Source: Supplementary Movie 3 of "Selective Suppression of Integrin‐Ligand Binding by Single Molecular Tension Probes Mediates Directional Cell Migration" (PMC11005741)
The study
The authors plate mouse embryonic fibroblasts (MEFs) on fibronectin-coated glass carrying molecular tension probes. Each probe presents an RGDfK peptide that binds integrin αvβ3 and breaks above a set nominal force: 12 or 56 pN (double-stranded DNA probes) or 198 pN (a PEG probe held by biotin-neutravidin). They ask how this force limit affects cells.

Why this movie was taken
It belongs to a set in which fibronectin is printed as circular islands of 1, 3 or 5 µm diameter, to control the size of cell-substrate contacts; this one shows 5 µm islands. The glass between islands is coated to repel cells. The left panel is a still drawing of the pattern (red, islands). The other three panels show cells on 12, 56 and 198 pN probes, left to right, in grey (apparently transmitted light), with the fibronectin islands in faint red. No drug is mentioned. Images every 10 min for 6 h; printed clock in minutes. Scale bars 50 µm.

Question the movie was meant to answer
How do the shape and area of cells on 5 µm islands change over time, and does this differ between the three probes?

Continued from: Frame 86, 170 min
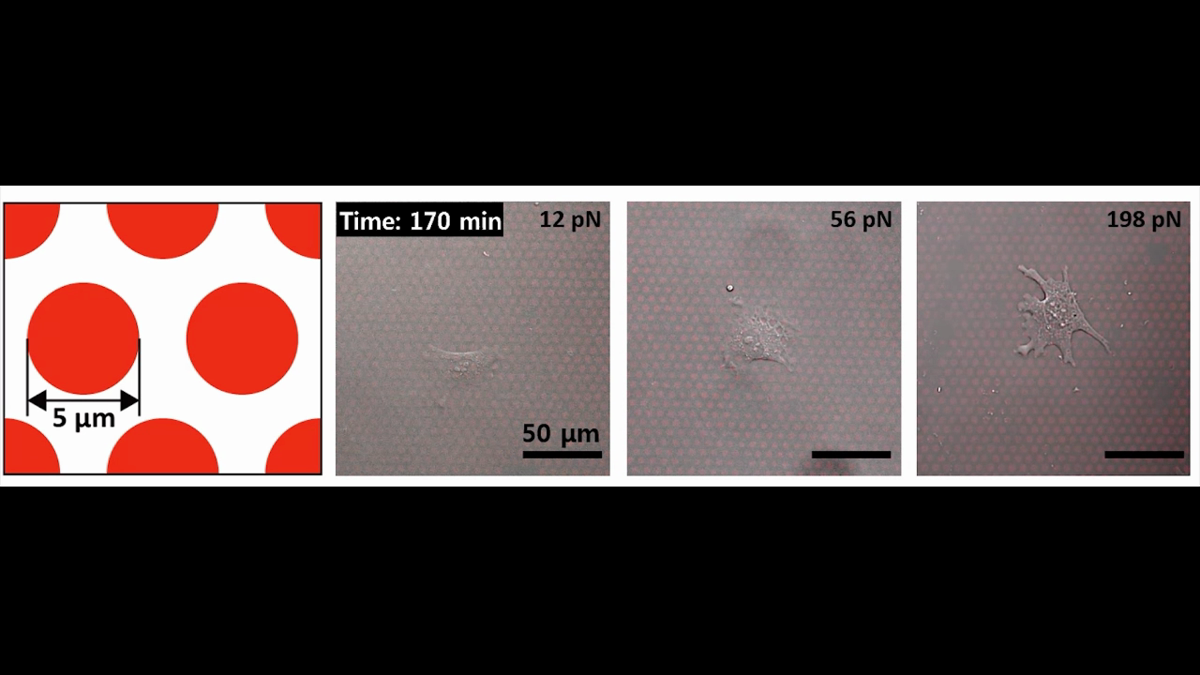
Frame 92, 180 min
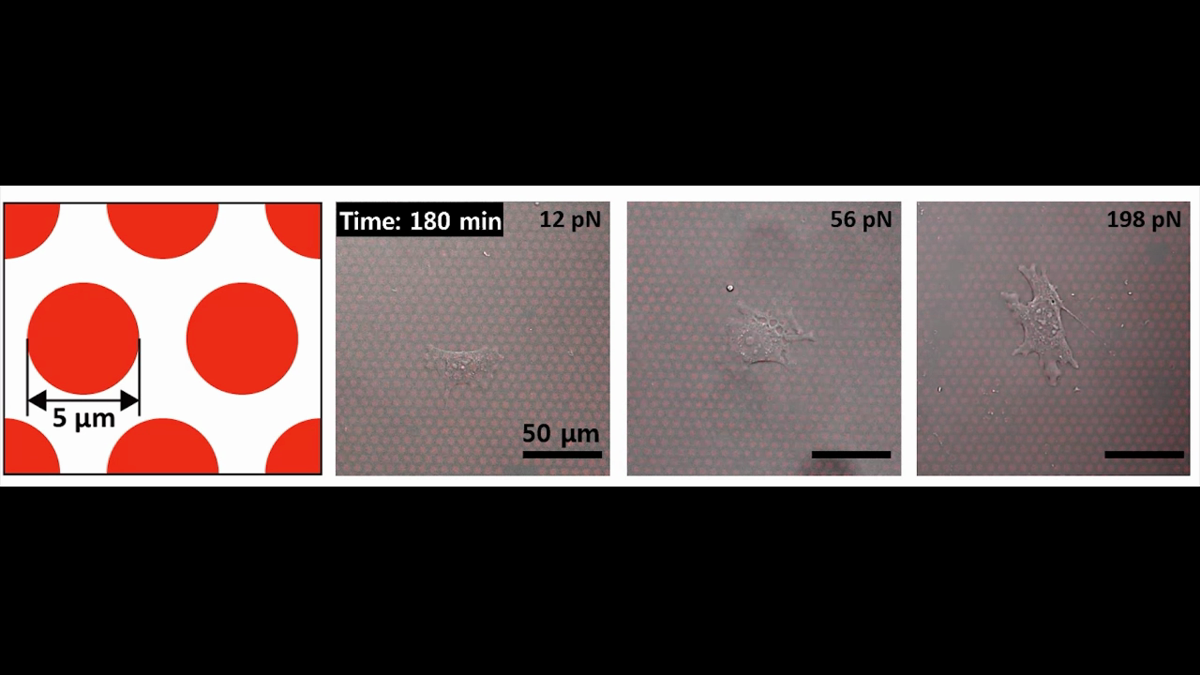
All three fibroblasts are shifting support from one place to another. In the 198 pN cell, the tapered flank arm thins to a faint thread while the body narrows and the lower end pushes out as a lobe. Cytoplasm has probably been pulled out of the arm by contraction, leaving a retraction fibre whose tip still holds, while protrusion continues along the long axis.

The 56 pN cell sends out a slender side arm, soon joined by a second thin process with an edge between them, while patches on the opposite side fade. Its lower concave edge persists, so one tensioned border survives while other anchors turn over. Open rings in the body stay in place and are spaced roughly like the islands; they may be membrane ridges shaped by the pattern, or vacuoles.

The 12 pN cell keeps its arc and corners, but the process opposite them has lost its flared tip and become a fine thread. The islands are sharp in this picture, so poor contrast is unlikely to explain it. The tip has probably let go or emptied back into the body, leaving a thin fibre, much as in the 198 pN cell.

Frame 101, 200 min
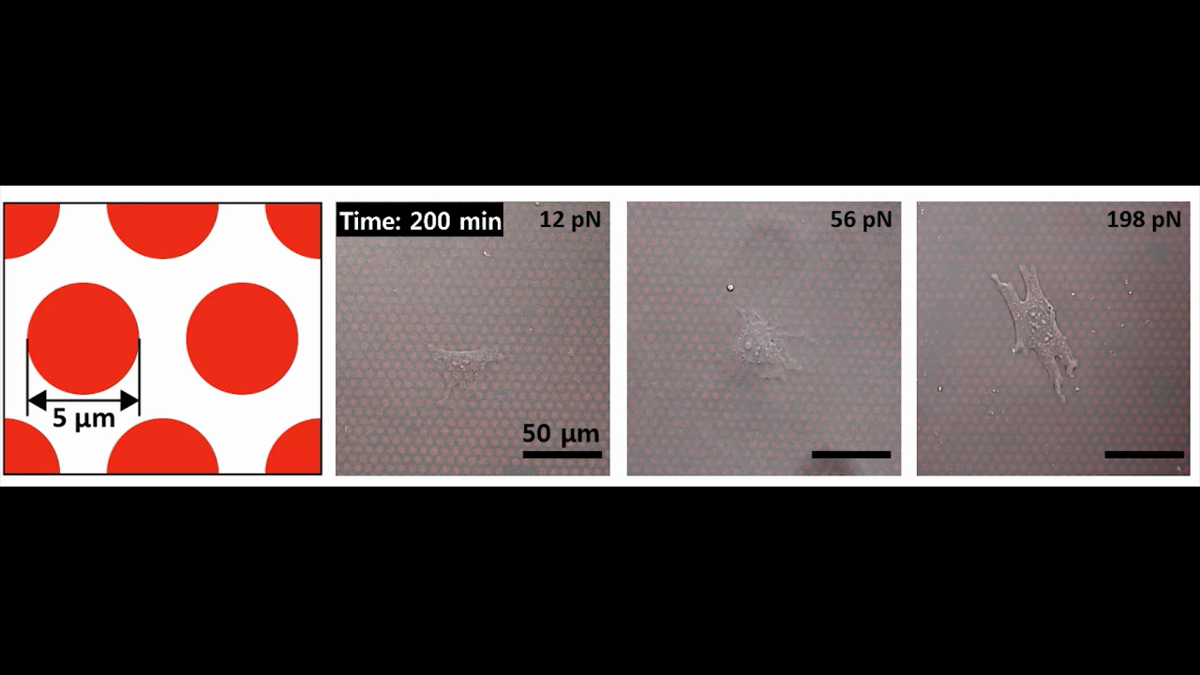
The 198 pN fibroblast is committing to one long axis. By about 190 min the thin side thread seen at 180 min is gone, so its tip probably released or broke. The flanks have smoothed, and by 200 min the cell stretches between two long upper arms and a narrow, forked lower end. Contractile edges along its flanks probably suppress side protrusion, while adhesions at the two ends carry the tension.

The 56 pN cell loses the lower concave edge that I had read as a surviving border, and by 190 min its side arm is reduced to a short stub. By 200 min a long, faint side process is back, together with pointed upper corners and a short lower lobe, so its anchors are still turning over around a body that stays in place.

The 12 pN cell keeps both corners and its arc. Opposite them, the fine thread has thickened again into a process with a widened tip, close to where the earlier tip stood. Protrusion has probably resumed along a fibre that stayed attached, so this side is being pulled back and re-extended rather than simply held.

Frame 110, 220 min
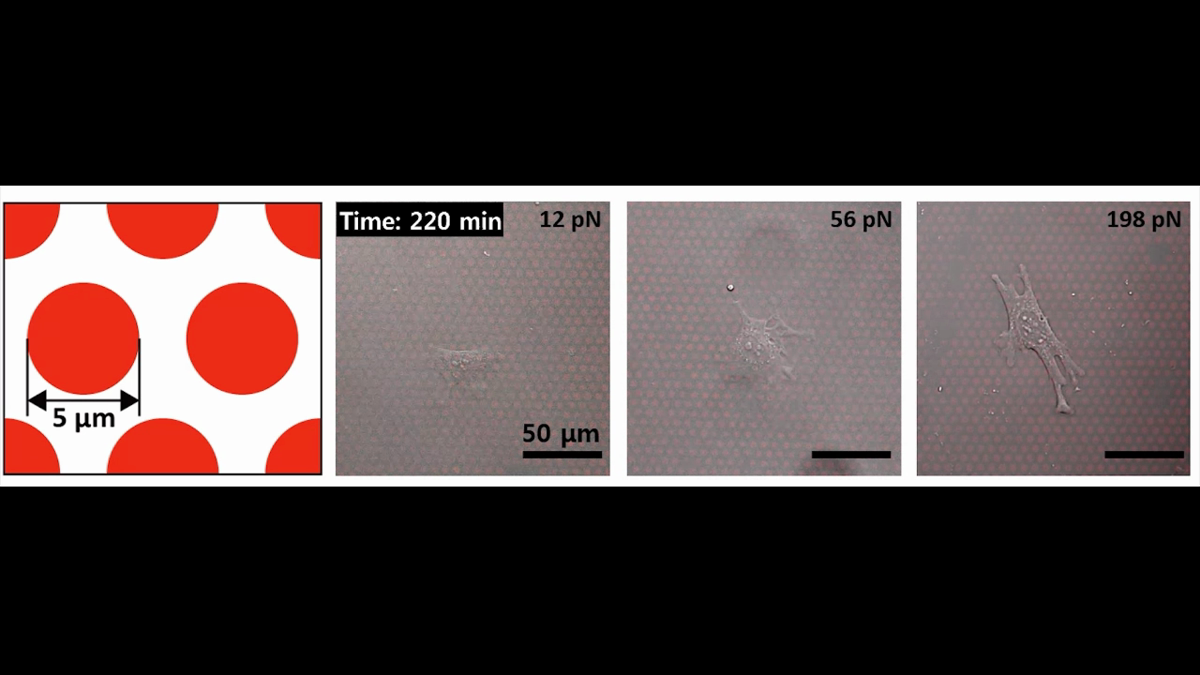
The 198 pN fibroblast is strengthening its long-axis shape by extending the lower end. By 210 min the forked end is giving way to one longer arm with a flared tip, and by 220 min that arm reaches further while both upper arms hold and the body narrows. The flared tip is probably an actin-driven front gaining islands, with contraction drawing in the flanks. Side protrusion continues as well: a blunt corner on one flank has opened by 220 min into a thin, lobed lamella, and short spurs remain near the lower end, so my idea that the tensioned flanks suppress side protrusion was too strong.

The 56 pN cell keeps its pointed upper process, now thin and longer, and its side arm has become a clearer branched extension with curved edges between the branches. It is rebuilding corners around a granular body that stays in place.

The 12 pN panel only repeats its 200 min picture with fading contrast, so the fading of its opposite process is not retraction, and its arc and corners gain no new support as stable.

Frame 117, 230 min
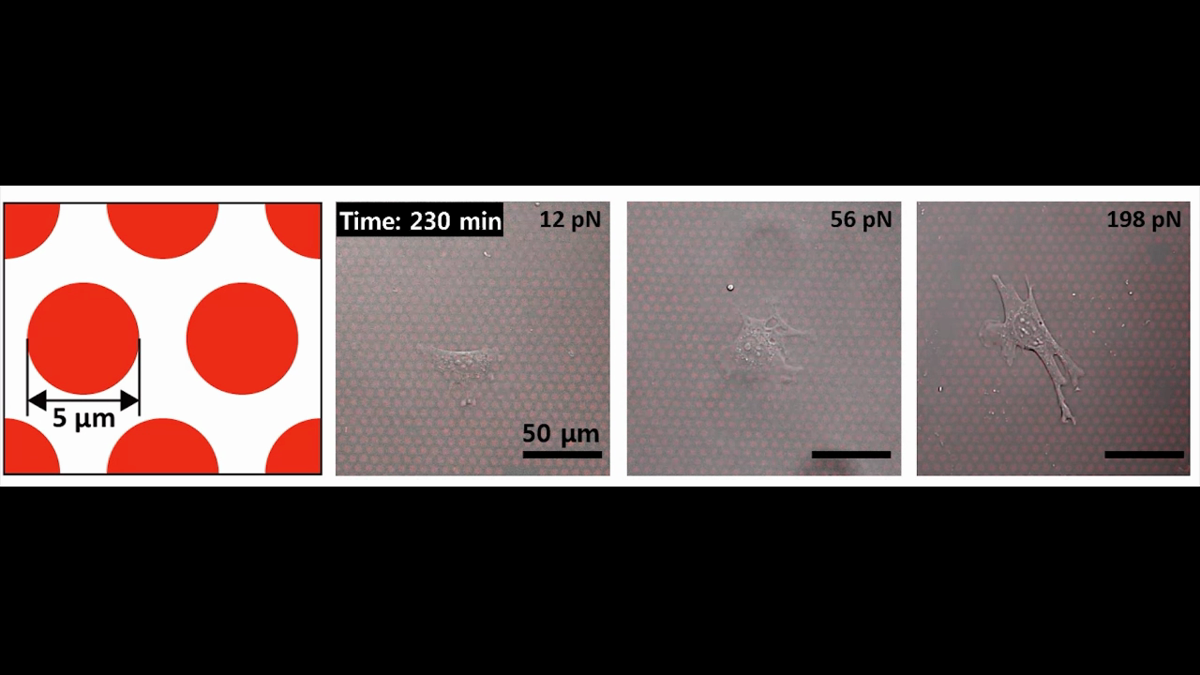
The 198 pN fibroblast is widening its flank front while keeping its long axis. The thin, lobed margin of 220 min has spread into a larger, ragged fan, probably an actin-driven lamella gaining more islands. The lower arm stays extended but is more slender with a smaller tip, and one upper arm is shorter, so some membrane and traction may be shifting back to the side. Elongation is therefore not a final commitment for this cell.

The 56 pN cell's long upper process loses its bright tip and fades to a very thin fibre above a short edge between two corners, so it has probably been emptied without clearly letting go. The branched side arm holds, and a lower corner reaches out.

The 12 pN cell has changed in its new picture. One corner has reached out, widening the span between its tips to just over 50 µm, while the process on the opposite side has shrunk to a short spur. Its body also lies over 10 µm nearer the arc side than at the start, so this apparently quiet cell has crept toward its tensioned edge. A compact bright object now lies about 17 µm from the lost tip; it may be a ruffle on a thin margin or attached debris, and it is not the earlier tip.

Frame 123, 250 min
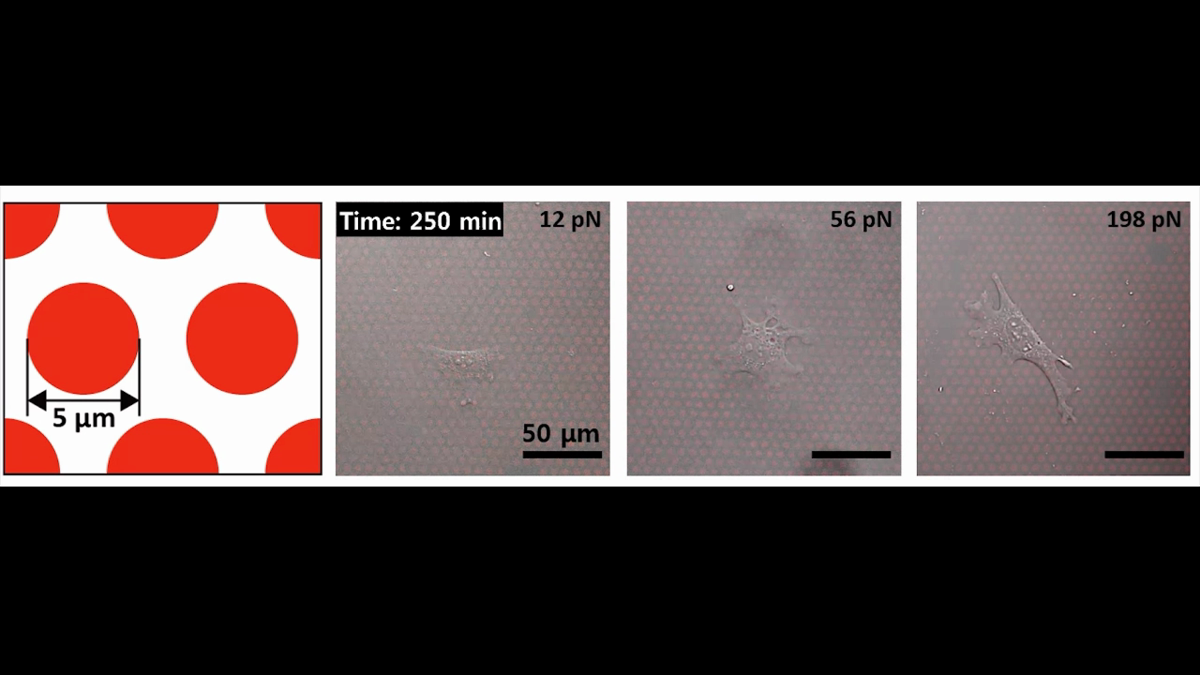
The 198 pN fibroblast is trading its far-side anchors for a growing front on the opposite flank. By 240 min one upper arm has collapsed to a short spur while the fan opposite has broadened, its scalloped edge pushing out blunt lobes. By 250 min the spur is gone, the flank it left is nearly straight, and the side branch near the lower end has shortened into a thick, bright stub, as expected when released membrane and cytoplasm bunch up during retraction. Myosin II probably pulls in this side as its adhesions let go, while actin polymerisation advances the fan. The other upper arm and flared lower arm hold, so the long axis survives.

The 56 pN cell briefly broadens its lower margin at 240 min, then by 250 min becomes a compact star with clearer concave edges, suggesting tension between several corners, including the persistent side arm.

The 12 pN panel repeats its 230 min picture, so it cannot show whether that cell held its shape.

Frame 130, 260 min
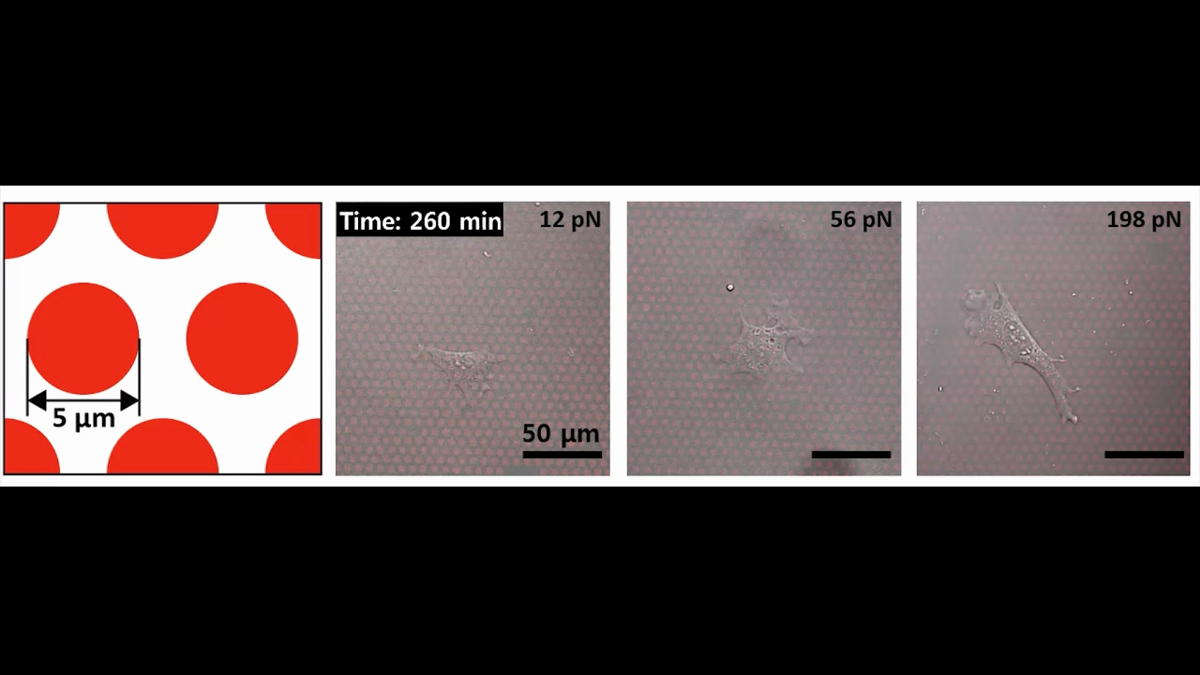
The 198 pN fibroblast is finishing its retraction on one flank while advancing at its upper end. The thick stub of 250 min has been absorbed, leaving a fine, nearly straight thread with a small tip. The body probably reclaimed the bunched membrane and cytoplasm as myosin II pulled, with the thread still attached as a retraction fibre. At the upper end, the gap between the long arm and the fan has mostly filled, and a ruffled lobe marks the fan's far corner, as expected if actin-driven lamella is bridging more islands. The lower arm stays extended, but its flared tip has become a compact knob, so protrusion there has probably paused while the anchor holds.

The 56 pN cell has broadened its side branch into two corners joined by a concave edge, probably by gaining a second anchor.

The 12 pN cell keeps its arc in a new picture, with tips about 55 µm apart. Away from the arc, the compact bright object of 230 min is gone from its place, and a bright, angular spur stands on another part of the lower margin, so a new point of attachment may be forming on that side.

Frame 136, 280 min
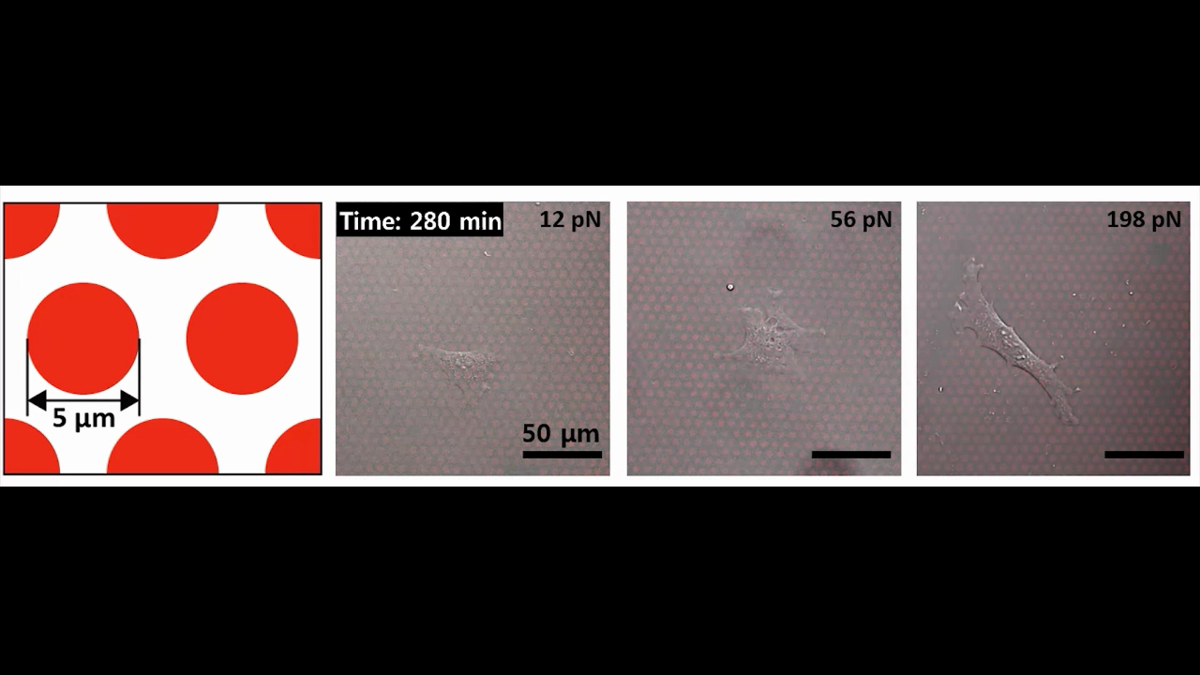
The 198 pN fibroblast is moving its leading tip from an old anchor to a new one. By 270 min the long upper arm has shrunk to two short spurs, while a ruffled lobe beside it pushes out. By 280 min that lobe is a narrow arm with a flared tip, and the neighbouring fan has broken into curled, concave segments. Actin-driven protrusion is probably concentrating in the new arm while poorly held lamella folds back. The lower arm broadens and its knob flattens, so the pause in protrusion I inferred there was brief. The nearby flank thread gains a webbed base, then shortens, suggesting brief regrowth along a still-attached fibre.

The 56 pN cell regains a thin upper margin and extends its side processes. Its ring-like structures blur as the body loses relief, so it is probably flattening, although focus may contribute.

The 12 pN panel repeats its 260 min picture, so these 20 minutes add nothing on its arc, corners or lower spur.

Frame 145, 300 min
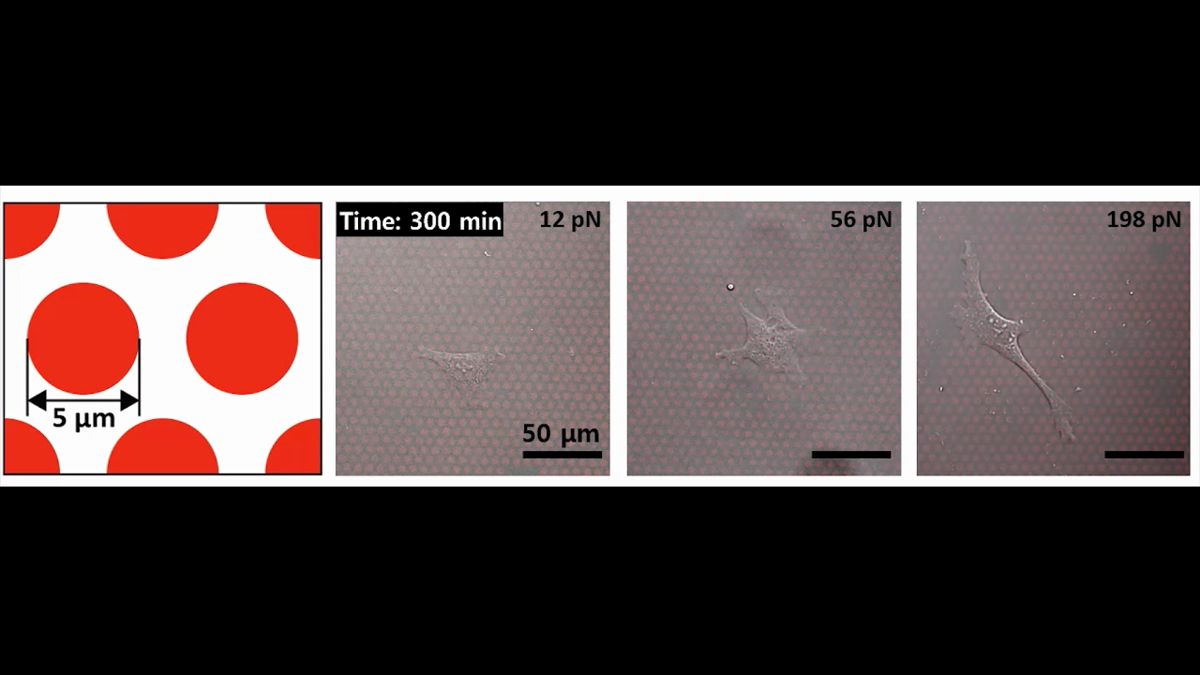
The 56 pN fibroblast is now organising its margin around tensioned corners. By 290 min its ragged upper edge has become a pointed corner, joined to the side process by a smooth inward arc. By 300 min the arc persists, while the process has thickened and its tip has put out small ruffled lobes. This suggests an anchored site that bears tension while actin polymerisation probes nearby islands. A lower corner on the opposite side has sharpened too. The ring-like structures remain visible, so my inference of flattening from their blur was too strong.

The 198 pN cell lengthens along its main axis: the upper arm advances, the lower arm becomes slender and smooth, and the thick body narrows as flank spurs disappear. Myosin II is probably drawing in the sides while both ends stay attached, although a faint flank margin and one side corner persist.

The 12 pN cell, in a new picture, keeps its broad arc with tips still nearly 55 µm apart, while the bright spur on its lower margin has gone. Its two main corners therefore last, while attachments on the side away from the arc keep changing.

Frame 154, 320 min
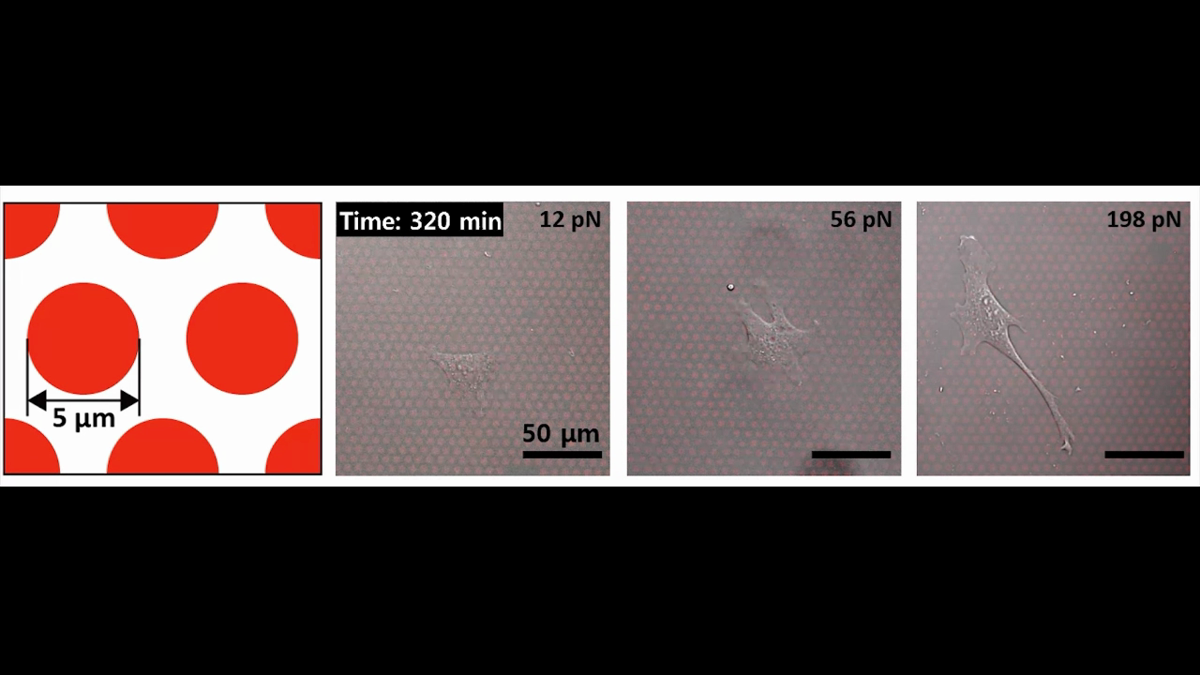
The 198 pN fibroblast is becoming polarised, and its body is moving toward its upper end. Its narrow upper arm has a brighter tip by 310 min and by 320 min opens into a broad lamella with a ruffled edge, probably driven by actin. The granular body shifts roughly 10 to 15 µm in that direction, while the opposite arm stays long and slender, like an attached tail. The flanks remain active: a blunt side arm appears by 310 min, then flattens into a thin corner, and the opposite corner lengthens into a spur.

The 56 pN cell's side process shortens by about 310 min and is gone by 320 min, so the anchor I inferred at 300 min did not last. Its two upper arms remain, now edged by a deep notch, so support has again shifted, this time toward attachments that were already there.

The 12 pN cell's span has narrowed in its new picture from nearly 55 µm to somewhat over 40 µm, with both corners drawn inward and only a faint line left beyond one of them. The islands are sharp here, so this is probably real: long-lasting anchors have slipped or released, perhaps leaving a thin fibre.

